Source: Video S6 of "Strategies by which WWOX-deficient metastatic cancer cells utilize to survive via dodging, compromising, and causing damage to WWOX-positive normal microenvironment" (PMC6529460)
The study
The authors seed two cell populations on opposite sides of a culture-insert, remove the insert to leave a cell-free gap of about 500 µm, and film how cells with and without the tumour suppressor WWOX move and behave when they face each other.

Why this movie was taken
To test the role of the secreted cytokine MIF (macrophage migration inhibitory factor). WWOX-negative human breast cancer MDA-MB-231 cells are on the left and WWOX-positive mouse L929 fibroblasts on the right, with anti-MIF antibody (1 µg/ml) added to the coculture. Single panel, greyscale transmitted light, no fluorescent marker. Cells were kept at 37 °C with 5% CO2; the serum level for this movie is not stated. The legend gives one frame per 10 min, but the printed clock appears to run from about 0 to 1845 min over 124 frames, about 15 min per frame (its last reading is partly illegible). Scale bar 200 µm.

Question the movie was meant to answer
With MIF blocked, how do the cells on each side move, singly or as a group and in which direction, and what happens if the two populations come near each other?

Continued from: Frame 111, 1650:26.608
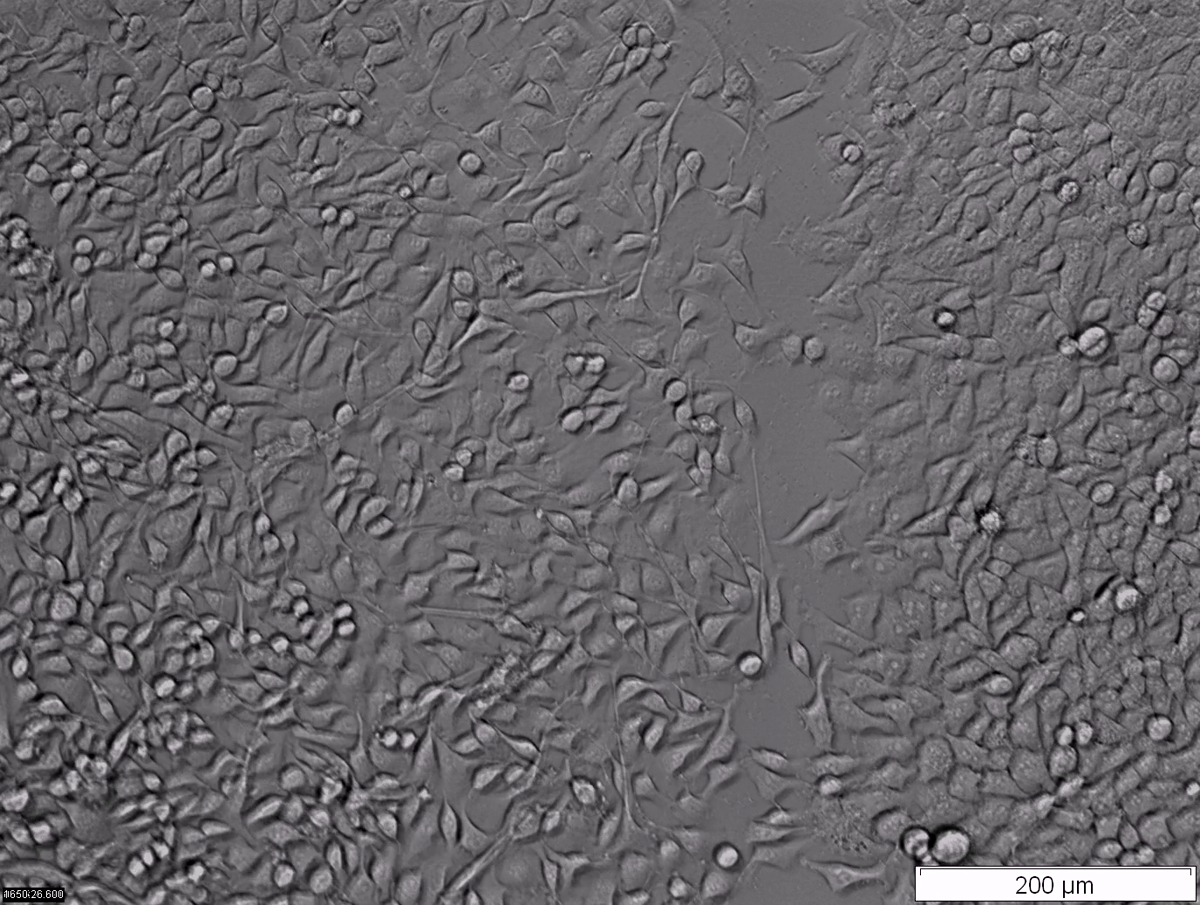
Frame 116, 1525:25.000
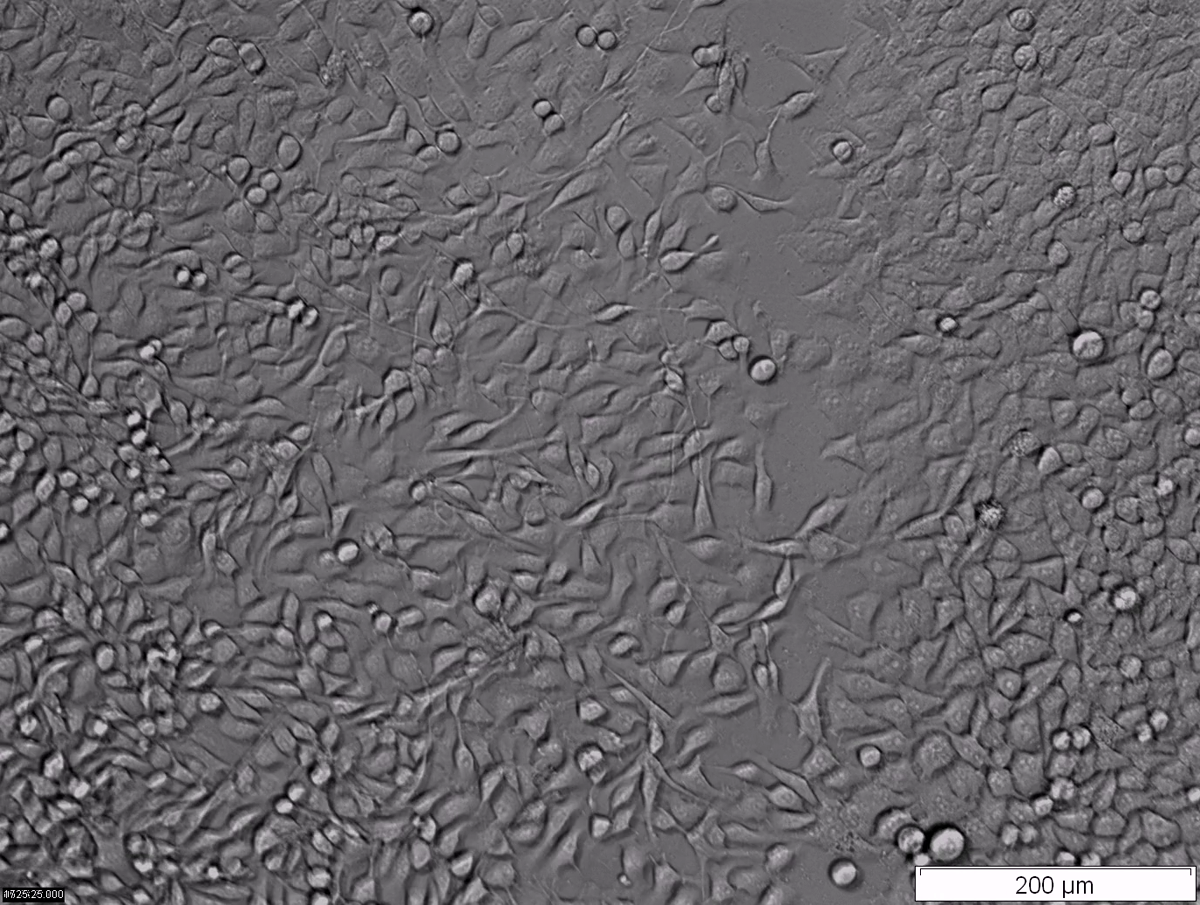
Over about 75 min (the clock appears to read 1725, not 1525), the WWOX-negative cancer cells make a firmer bridge to the WWOX-positive fibroblasts low in the gap but still do not enter their sheet. A spindle fibroblast at the margin, nearly stationary, is now touched or nearly touched by a horizontal cancer cell process, with more elongated cancer cells just below. The long process that ran parallel to the margin thins to a strand and is lost, so it was a transient extension. Higher up, about 50–70 µm of bare substrate persists beside slow, splayed cancer cells; closure is local, with no sign of a general attraction.

The oval cancer cell that rounded last time becomes a pair within 15 min, confirming mitosis, and spread spindle cells later occupy that area. The scout's daughters flatten and are hard to tell from the margin; a newly rounded cell nearby cannot be assigned to either population. The spiky fibroblast remains compact, and the bright bodies at the lower margin stay rounded, still fitting death or stalled division.

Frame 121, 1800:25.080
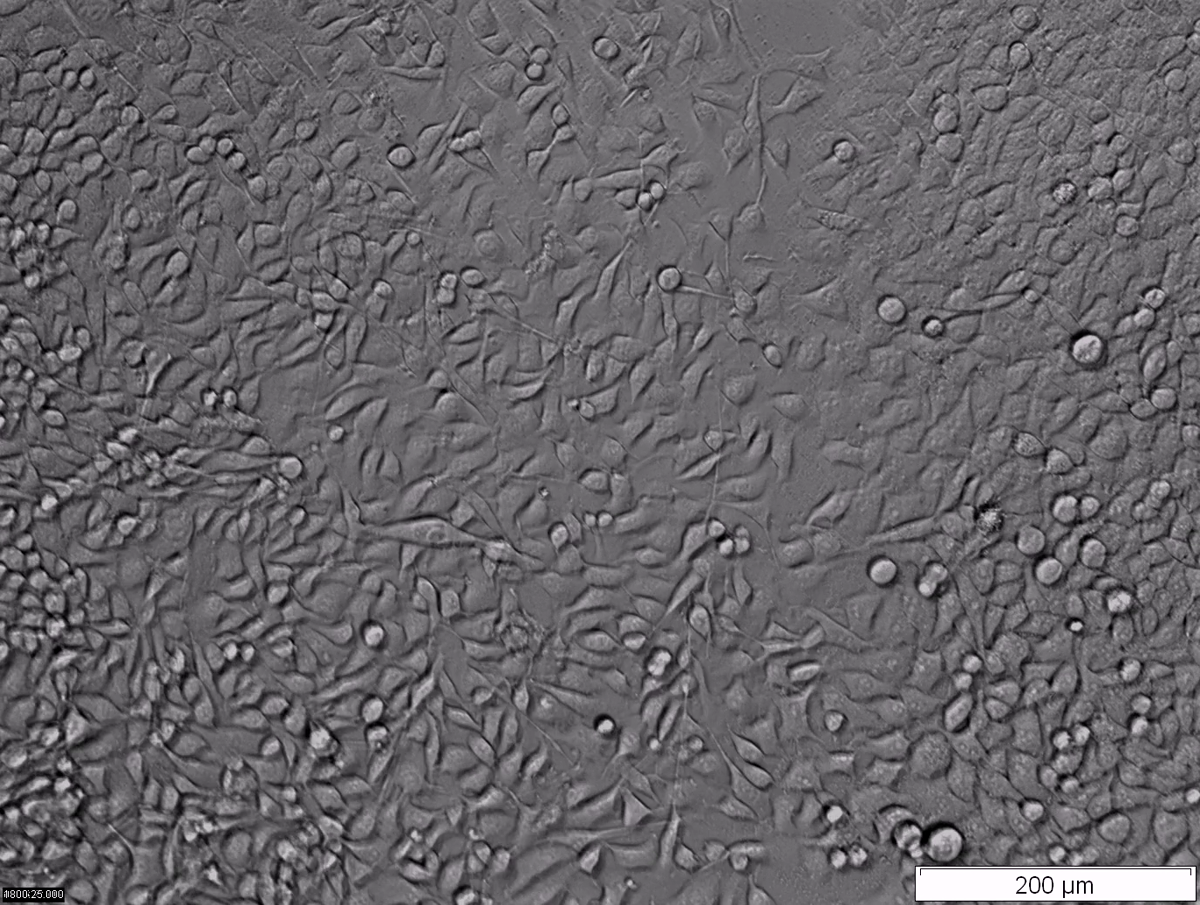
The WWOX-negative cancer cells now meet the WWOX-positive fibroblasts along more of the gap, and division helps supply cells to the meeting zone. The unassigned rounded cell in the middle becomes a pair within 15 min and flattens within about 45 min. Spread cells then occupy much of the substrate there, leaving only narrow spaces. Lower down, another front cell compacts, divides and respreads. Around the bridge, cells abut so closely that identities blur, so limited mixing cannot be excluded, though no deep invasion is evident.

Higher up, a splayed cancer cell stretches along the gap and roughly 30–40 µm of bare substrate remains, so closure is still uneven and needs no specific attraction.

Several fibroblasts round within the last 30–45 min near the contact and deeper in the sheet, probably entering mitosis. The very large body formed when three bright bodies joined has stayed round for about 5 h, far longer than the divisions around it, which fits mitotic arrest or a failing cell better than simple delay. The spiky fibroblast and lower bright bodies remain unspread.

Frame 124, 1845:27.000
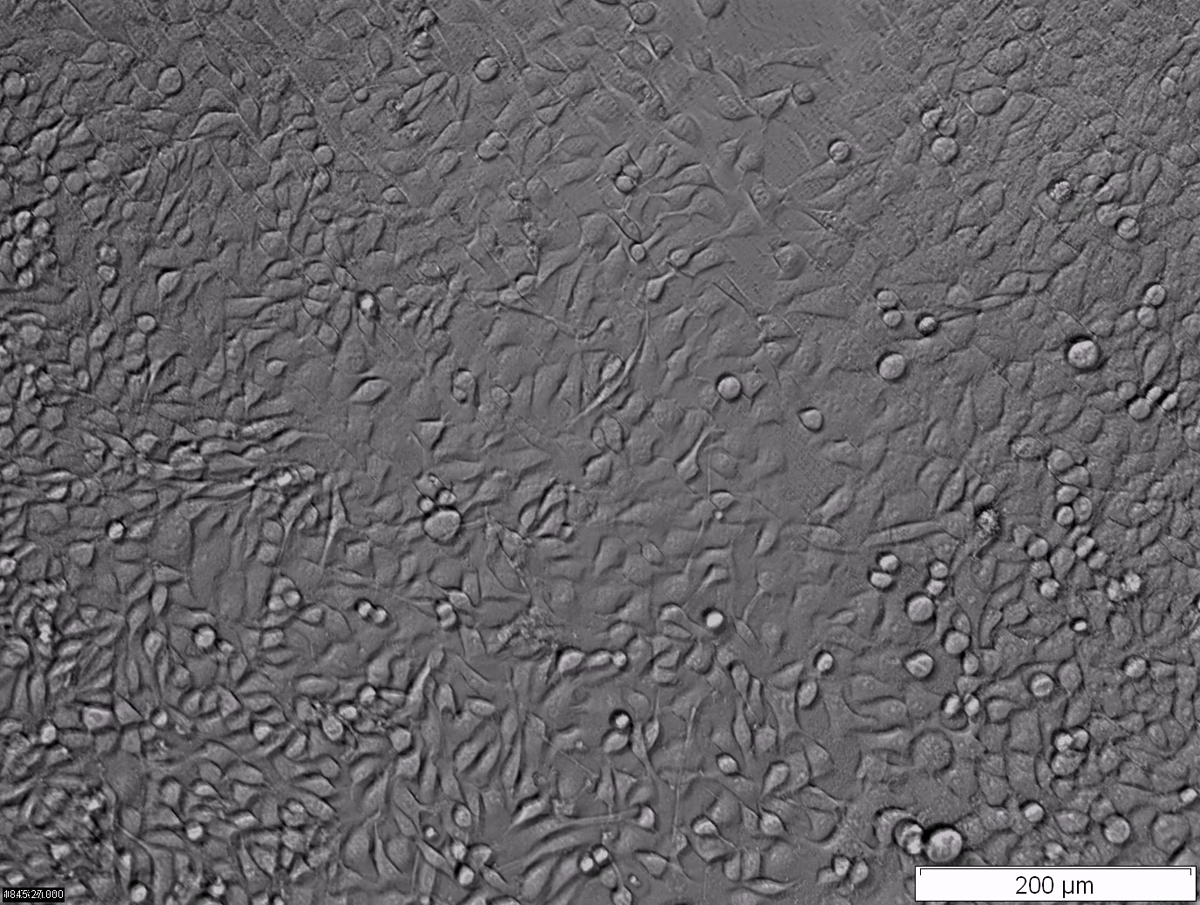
The WWOX-negative cancer cells and WWOX-positive fibroblasts end the movie abutting along most of the middle and lower gap, still dividing, with no boundary I can trace there, no visible deep invasion and no broad retreat. Near the top, cancer cells fill more substrate and reach the fibroblasts in places, but bare pockets of roughly 40–80 µm remain, so closure is incomplete.

Among the fibroblasts, a cell that rounded near the contact becomes a pair within 15 min and another by 45 min, confirming mitosis; several others deeper in the sheet also split. The very large cell is still round and undivided after about 6 h, so arrest is more likely than delay. Behind the cancer front, a big elongated cell rounds within 15–30 min, probably entering mitosis, while a smaller one becomes a pair. The spiky fibroblast and lower bright bodies never respread, so death remains likely, and one body from the large edge cell that divided about 5 h ago also stays round.

Overall, the cancer cells cover most of the gap as a loose, dividing front with occasional single invaders, while the fibroblasts mostly proliferate in place. This movie alone cannot show whether MIF blockade shaped that.

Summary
WWOX-negative MDA-MB-231 cancer cells close most of a roughly 450 µm gap, while WWOX-positive L929 fibroblasts mainly proliferate behind a slowly creeping margin. The cancer cells finish spreading within about 45 min, and their front loosens from about 2 h. Individual cells extend and retract protrusions, with open space and probably crowding behind favouring outward movement. The nearest cells are about 320 µm apart at 240 min, 140 µm at 870 min and 55 µm at 1290 min. Division at the cancer rim briefly halts crawling, but respread daughters rejoin the advance. A convincing single cell breaks away by 1440 min and another by 1500 min. Close approaches or contacts follow from about 1410 min, some of them reversible. By 1845 min the populations abut through the middle and lower gap without a traceable boundary, with bare pockets near the top. The fibroblast margin gains only about 40–60 µm by 1365 min, while its sheet becomes visibly more crowded.

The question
With anti-MIF present, the cancer cells move toward the fibroblasts as a loose collective (240–1365), with occasional single invaders (1440–1560). The fibroblasts stay as a sheet and barely advance, apart from one tethered scout. When the two come near, I see no broad retreat and no deep invasion. Backward moves are short: a lone cell at the top backs up about 25 µm and rejoins its sheet (1365–1440), and some contacts separate by about 30–40 µm (1500, 1650), which ordinary retraction could explain. The populations finally abut (1800–1845); limited mixing cannot be excluded without labels.

In the study's untreated coculture at similar density (another movie), single cancer cells leave while the gap is still wide, and one reaches the fibroblast edge, then turns back by well over 100 µm. I see no such long reversal here. That fits MIF contributing to retreat, but these are single movies, antibody efficacy is unshown, and a matched isotype-antibody coculture is needed. Empty space alone could set the forward direction.

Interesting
Very large fibroblasts round up and some are pinched into three or four bodies at once (about 705, 810 and 1215), which suggests multipolar division of polyploid cells. Daughters of the last two spread. In the first, two bodies come together again and none spreads; near 1485, three bodies deeper in the sheet join into one that stays round for 6 h. Failed cytokinesis and arrest are likely, but dying cells could look similar. Chromatin and tubulin reporters, with lineage tracking, would distinguish these.

The fibroblasts divide repeatedly and look smaller and more crowded by 1365–1845, yet expand little. They also hardly advance in the untreated movie at similar density, so the antibody need not be the cause; facing sparse cancer cells in another untreated movie they advance far. What they face, plating density or recording conditions may therefore matter. Plating them opposite empty space or cancer cells of set density, and measuring density and traction, would test it.

Cancer leaders change often, and rim division pauses advance before daughters crawl on (1170–1290). Proliferation may therefore both slow and supply invasion. MIF itself promotes proliferation of this cancer line in other work (PMC2716369), so blocking it could act through division as well as movement, although division clearly continues here. Blocking the cell cycle in the cancer cells before plating, then tracking the front, would measure the net effect.

